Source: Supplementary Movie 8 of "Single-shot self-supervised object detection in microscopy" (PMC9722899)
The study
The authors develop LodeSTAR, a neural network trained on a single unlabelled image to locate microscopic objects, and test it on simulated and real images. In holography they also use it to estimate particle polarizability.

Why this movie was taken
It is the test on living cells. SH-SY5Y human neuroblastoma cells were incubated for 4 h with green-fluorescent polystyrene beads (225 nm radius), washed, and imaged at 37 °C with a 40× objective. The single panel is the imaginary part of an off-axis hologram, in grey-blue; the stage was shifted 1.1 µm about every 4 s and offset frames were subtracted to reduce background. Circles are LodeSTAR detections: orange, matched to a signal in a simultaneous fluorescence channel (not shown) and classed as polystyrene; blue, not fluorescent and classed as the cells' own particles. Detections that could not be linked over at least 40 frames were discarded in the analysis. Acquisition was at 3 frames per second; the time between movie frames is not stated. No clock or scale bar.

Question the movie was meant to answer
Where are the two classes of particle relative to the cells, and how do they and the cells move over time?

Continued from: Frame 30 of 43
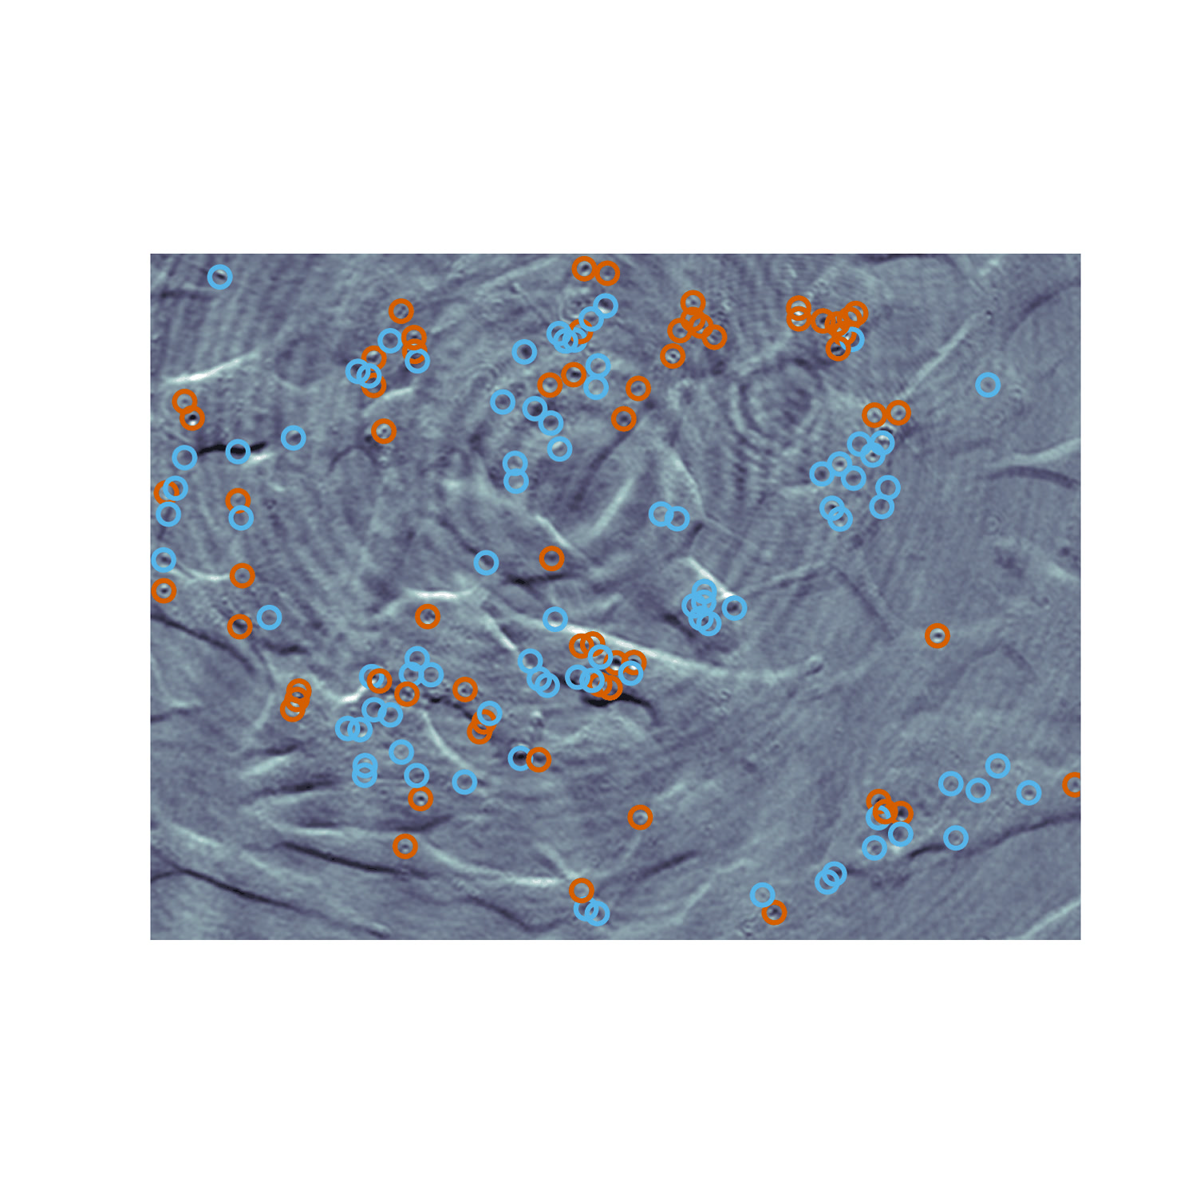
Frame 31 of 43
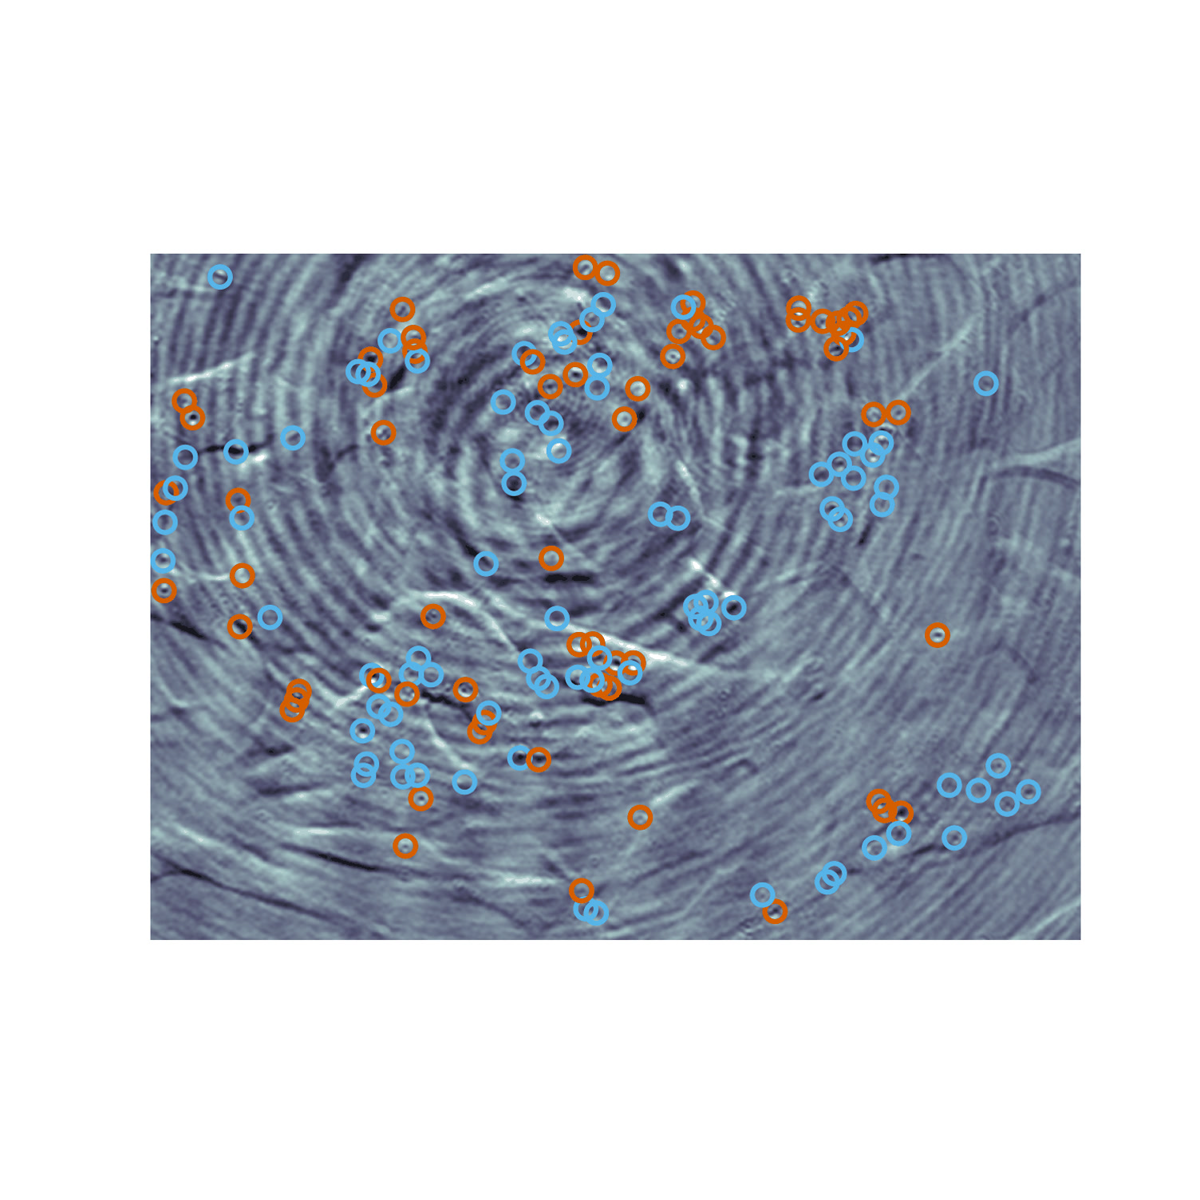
The cells still hold most beads and organelles in place: the bead row under the long margin, the lower bead trio and the right-hand native pool keep their arrangement, with no directed run and no clear margin movement despite strong returning rings. The lone bead beneath the arched bright margin shifts sideways by about a quarter of a marker's width, while beads in the row barely move. That suits local jiggling in crowded cytoplasm better than whole-cell drift, though a changing background could produce it.

In the dense native group, two adjacent marks become one near the inner position, while another appears lower beside an existing mark. No approach or path is visible, so changed detection is likelier than fusion or a hop. A bead mark beside a native one in the upper cells, and a native mark in the neighbouring bead cluster, appear within the strongest rings, making them weak evidence for shared compartments. The native mark on the long margin persists, further supporting a real particle there.

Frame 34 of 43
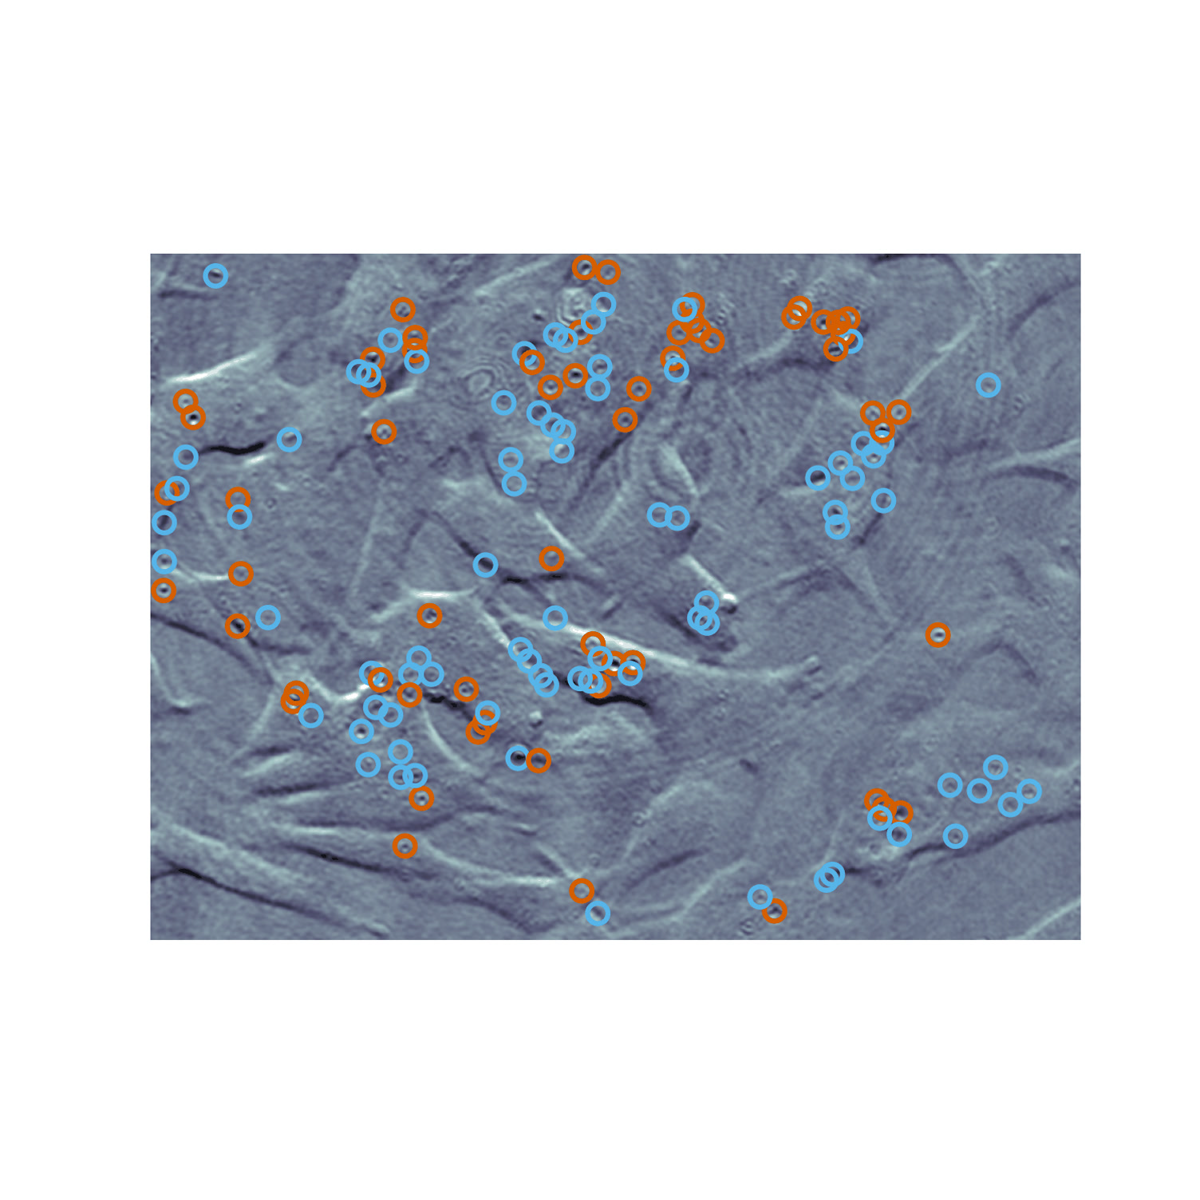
With the rings almost gone, the cells prove to have changed shape slowly. Beyond the branch point above the bright-tipped process, the thin filament can be followed for only a short stub, much less than in earlier ring-free views, and the junction lies about half a marker's width from its early position, on the side away from the filament. The cell probably withdrew this fine branch, though loss of focus could contribute. At lower left, the kinked bright margin has moved by about a third of a marker's width and one arm has broadened. The bright-tipped process itself has stayed put, so these are local changes rather than drift of the field. The upper-right bead file is now more than a marker's width from where it began.

In the native file beside the descending limb of the arched margin, a fourth particle is marked at the upper end and stays marked. The file follows the cell edge, so organelles may be packed or tethered there, perhaps along cytoskeleton, but no arrival is visible.

The native mark at the bright process tip drops out while a bright spot remains there, so detection was lost without clear evidence that anything moved away. A native mark on the dark left-hand margin vanishes as that edge sharpens and was probably cell edge. The bead trio left of the dense native group falls back to a pair with a native mark nearby, weakening my earlier view that its third bead was a real neighbour.

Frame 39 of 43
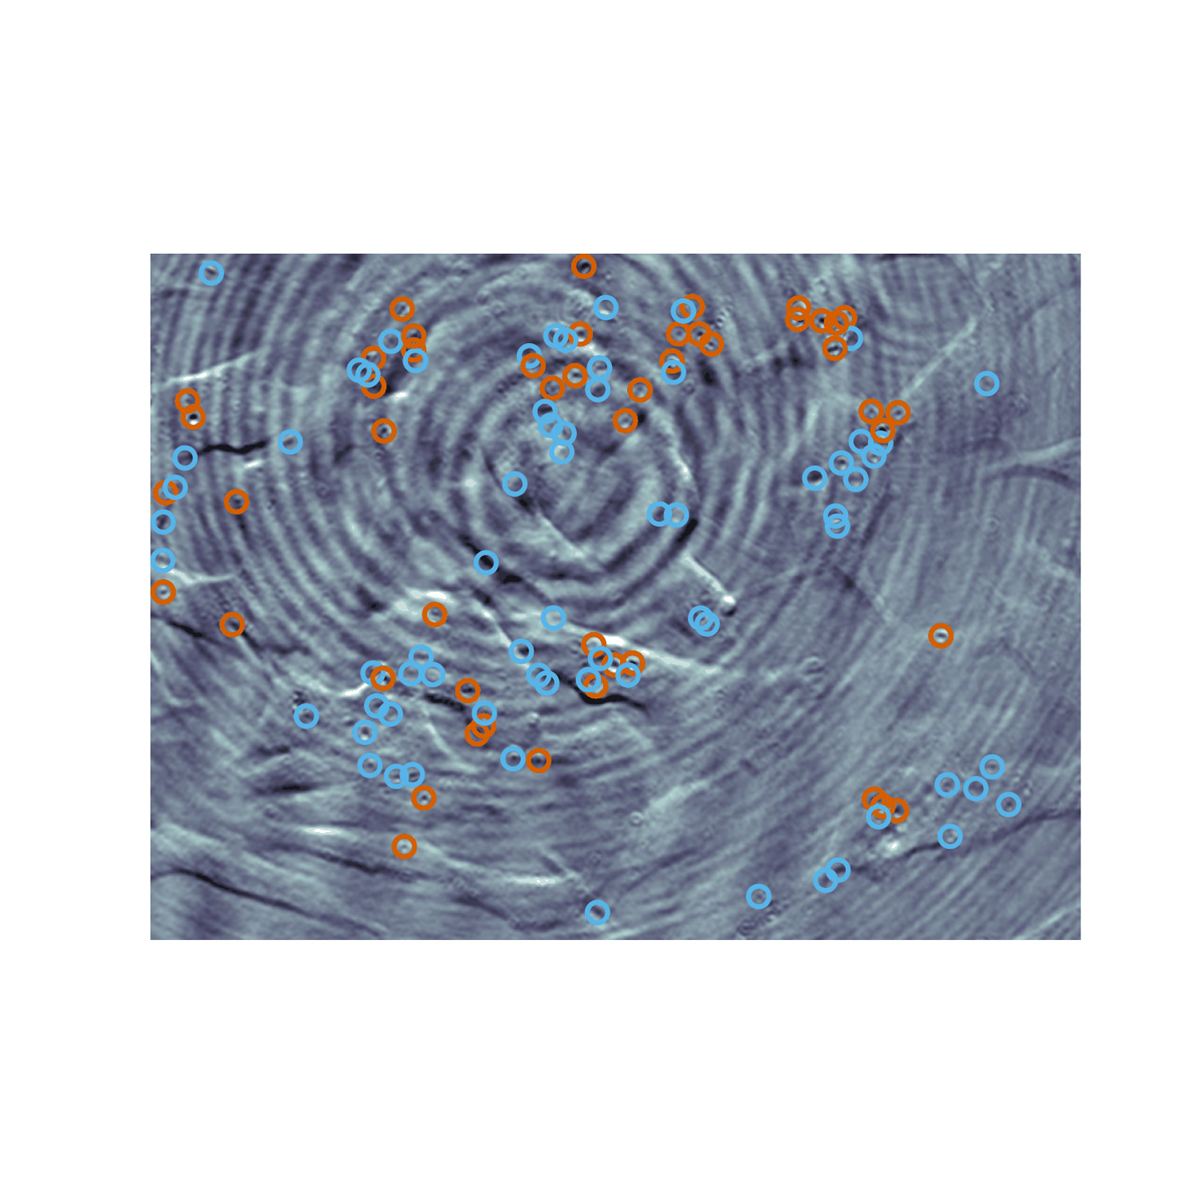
The cells still hold most cargo locally, but one organelle makes a more convincing small movement. Along the dark margin at the lower right, one of two overlapping native particles moves away from its partner by about a quarter of a marker's width, mostly over two or three frames, while the partner stays put. Two separate vesicles, one slipping along the cell edge by slow transport or biased jiggling, would explain this; it is not a long run. Particles in the upper cells continue their slow shared creep toward the central cells, and the lone far upper-left native particle keeps moving, now more than one and a half marker widths from its start. Beads in the row barely move, and margins still visible through the strong rings hold position.

Marks of both classes thin out gradually, including the bead pair by the kinked bright margin and one organelle within the file, and not a single new mark starts. None leaves a visible path, so they give no evidence of expulsion or degradation. Losses without any gains mirror the gains without losses at the start, as expected if short tracks are discarded: a track that would begin this late cannot be long enough to keep. Fading contrast is at most part of it.

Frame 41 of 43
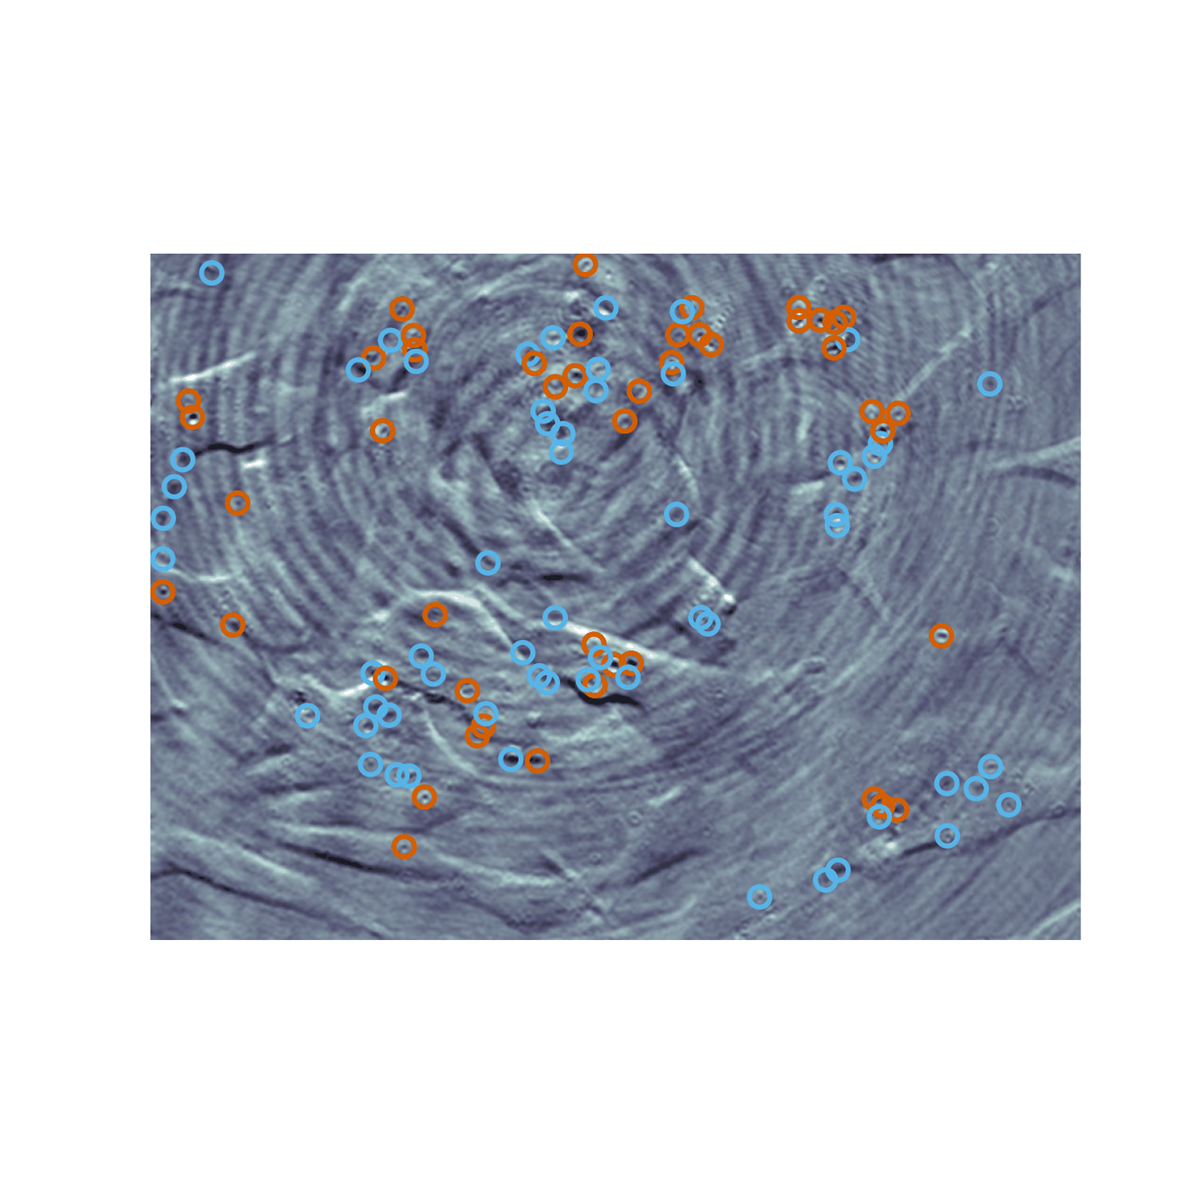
The cells still hold their cargo locally, and the organelle that crept along the lower-right dark margin has stopped, keeping its new distance from its partner. A brief step then a pause fits intermittent transport or biased jiggling better than a sustained motor-driven run. In the dense native group, one organelle shifts by about a quarter of a marker's width toward its stationary upper neighbours. Below it, two overlapping native particles draw together over successive steps by roughly a fifth of a marker's width. They could be neighbouring vesicles jostling, but the change is near localisation error and they remain separately marked, so fusion is not shown. The bead row and right-hand bead clusters barely move, and the arched margin emerges unchanged as the rings fade.

About ten native marks but only two or so bead marks vanish, without visible departures. Native losses despite clearing rings favour failed linking, including truncated tracks near the end, over poor contrast. At one loss among the central cells, a dark granular spot remains, so an organelle is probably still there.

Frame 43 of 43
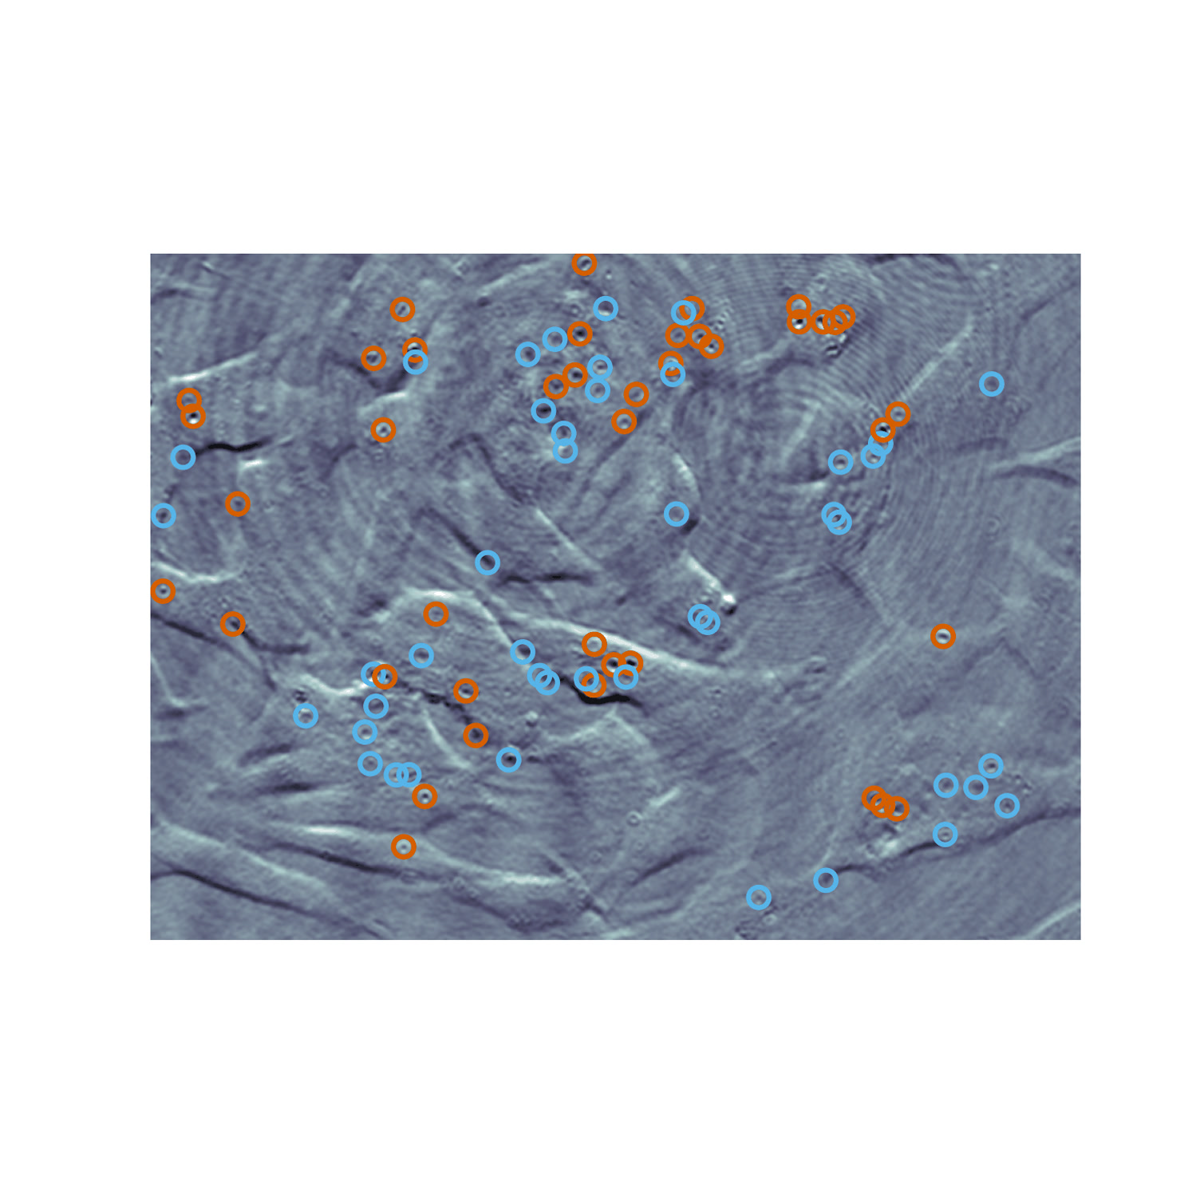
The cells end the movie with most beads and organelles still close to their neighbours. In the dense native group left of the bead row, the organelle that had just shifted toward its upper neighbours slips back by about the same quarter of a marker's width. Going out and back within a few frames suits tethered jiggling, or localisation error, better than a transport step. The organelle pair below it no longer draws together, consistent with jostling rather than fusion.

About fifteen native and six bead marks vanish without visible departures, even as the rings largely clear. A dense spot remains at a lost bead in the upper-right cluster, favouring ended tracks over expulsion. The native mark on the long margin also disappears, leaving its identity unresolved.

Margins have not moved over these last frames, but the fine filament beyond the branch point is no longer traceable. Over the whole movie, the upper-right bead file has crept by up to about one and a half marker widths while still grouped, and most particles of both classes in the upper cells have gone the same way, so slow carriage by the cell itself adds to local confinement. Beads and organelles share neighbourhoods, but shared vesicles are unproven, and discarding short tracks may have hidden the fastest cargo.

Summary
SH-SY5Y cells generally carry internalised beads in endosomes and lysosomes, whose movement depends on motors, tethering and crowding. Here the packed, elongated cells kept most beads and native particles beside the same neighbours, but much of this cargo crept slowly rather than staying still.

The clearest movement is shared. Among the upper cells, 26 of 30 well-tracked particles of both classes moved toward the central cells, while the field as a whole showed no drift. Three beads of the upper-right file moved together by about 1.1 to 1.4 marker widths. A lone far upper-left native particle went furthest, about 1.6 widths between frames 1 and 41. The lone bead in the right-hand cells moved about one width.

Cells changed shape a little. At the branch point above the bright-tipped process, a thick arm vanished between frames 6 and 7, and the filament beyond it was largely lost by frame 34. The kinked lower-left margin shifted by about a third of a marker's width. Most other margins stayed.

Native marks rose from 26 to 80–87 in frames 11–31, then fell to 44; bead marks went from 39 to about 70 and back to 41. Almost no mark ended before frame 9 and none began after frame 34, so discarding short tracks probably explains much of both slopes, rather than uptake or release.

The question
The movie answers partly. Frames 10, 22 and 30 show both classes within the cell layer, often as neighbours, but not evenly mixed: beads dominate the upper-right clusters, while native particles dominate the file by the bright process tip. Tracks from frame 1 to 43 show slow movement in both classes, shared between close neighbours and differing between cells. No fast directed run is seen. Most margins hold, with local remodelling.

The movie does not show which beads are inside cells or whether they share vesicles with native material. Slow drift is similar in the two classes; native marks jitter slightly more from frame to frame, but localisation error could cause that. Elapsed time is not given. If the 40-frame rule counts acquired frames, the shortest kept tracks, 9 or 10 movie frames, imply about a minute in all. Discarding short tracks may hide fast cargo.

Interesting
1. Beads and native particles closer than about two marker widths tend to move in the same direction, including bead–native pairs, and this fades with distance (frames 1–43). The cell body or flowing cytoplasm may carry them; in motile amoebae, locomotion likewise contributes to particle motion but does not explain all of it (PMC5155589). Confidence is high for the pattern, moderate for the cause. Track cell outlines with a membrane dye and subtract cell motion, then inhibit myosin II or disrupt microtubules with nocodazole.

2. Some neighbours break this rule. In one upper-cell pair, one bead descends by about a marker's width while the other nearly stays; in the lower-left cells, two beads and two native particles move in opposite directions (frames 1–43). Separate vesicles or overlapping cells might explain this. Confidence is moderate. Image in three dimensions with LAMP1 and a membrane dye.

3. In the lower-right group, two beads shift the same way and draw together by roughly half a marker's width (frames 1–30), then keep that spacing. Endosomes might be gathering, or the cell might be contracting locally. Confidence is moderate for the approach, low for the cause. Use pH-sensitive beads, fluorescent tubulin and dynein inhibition.

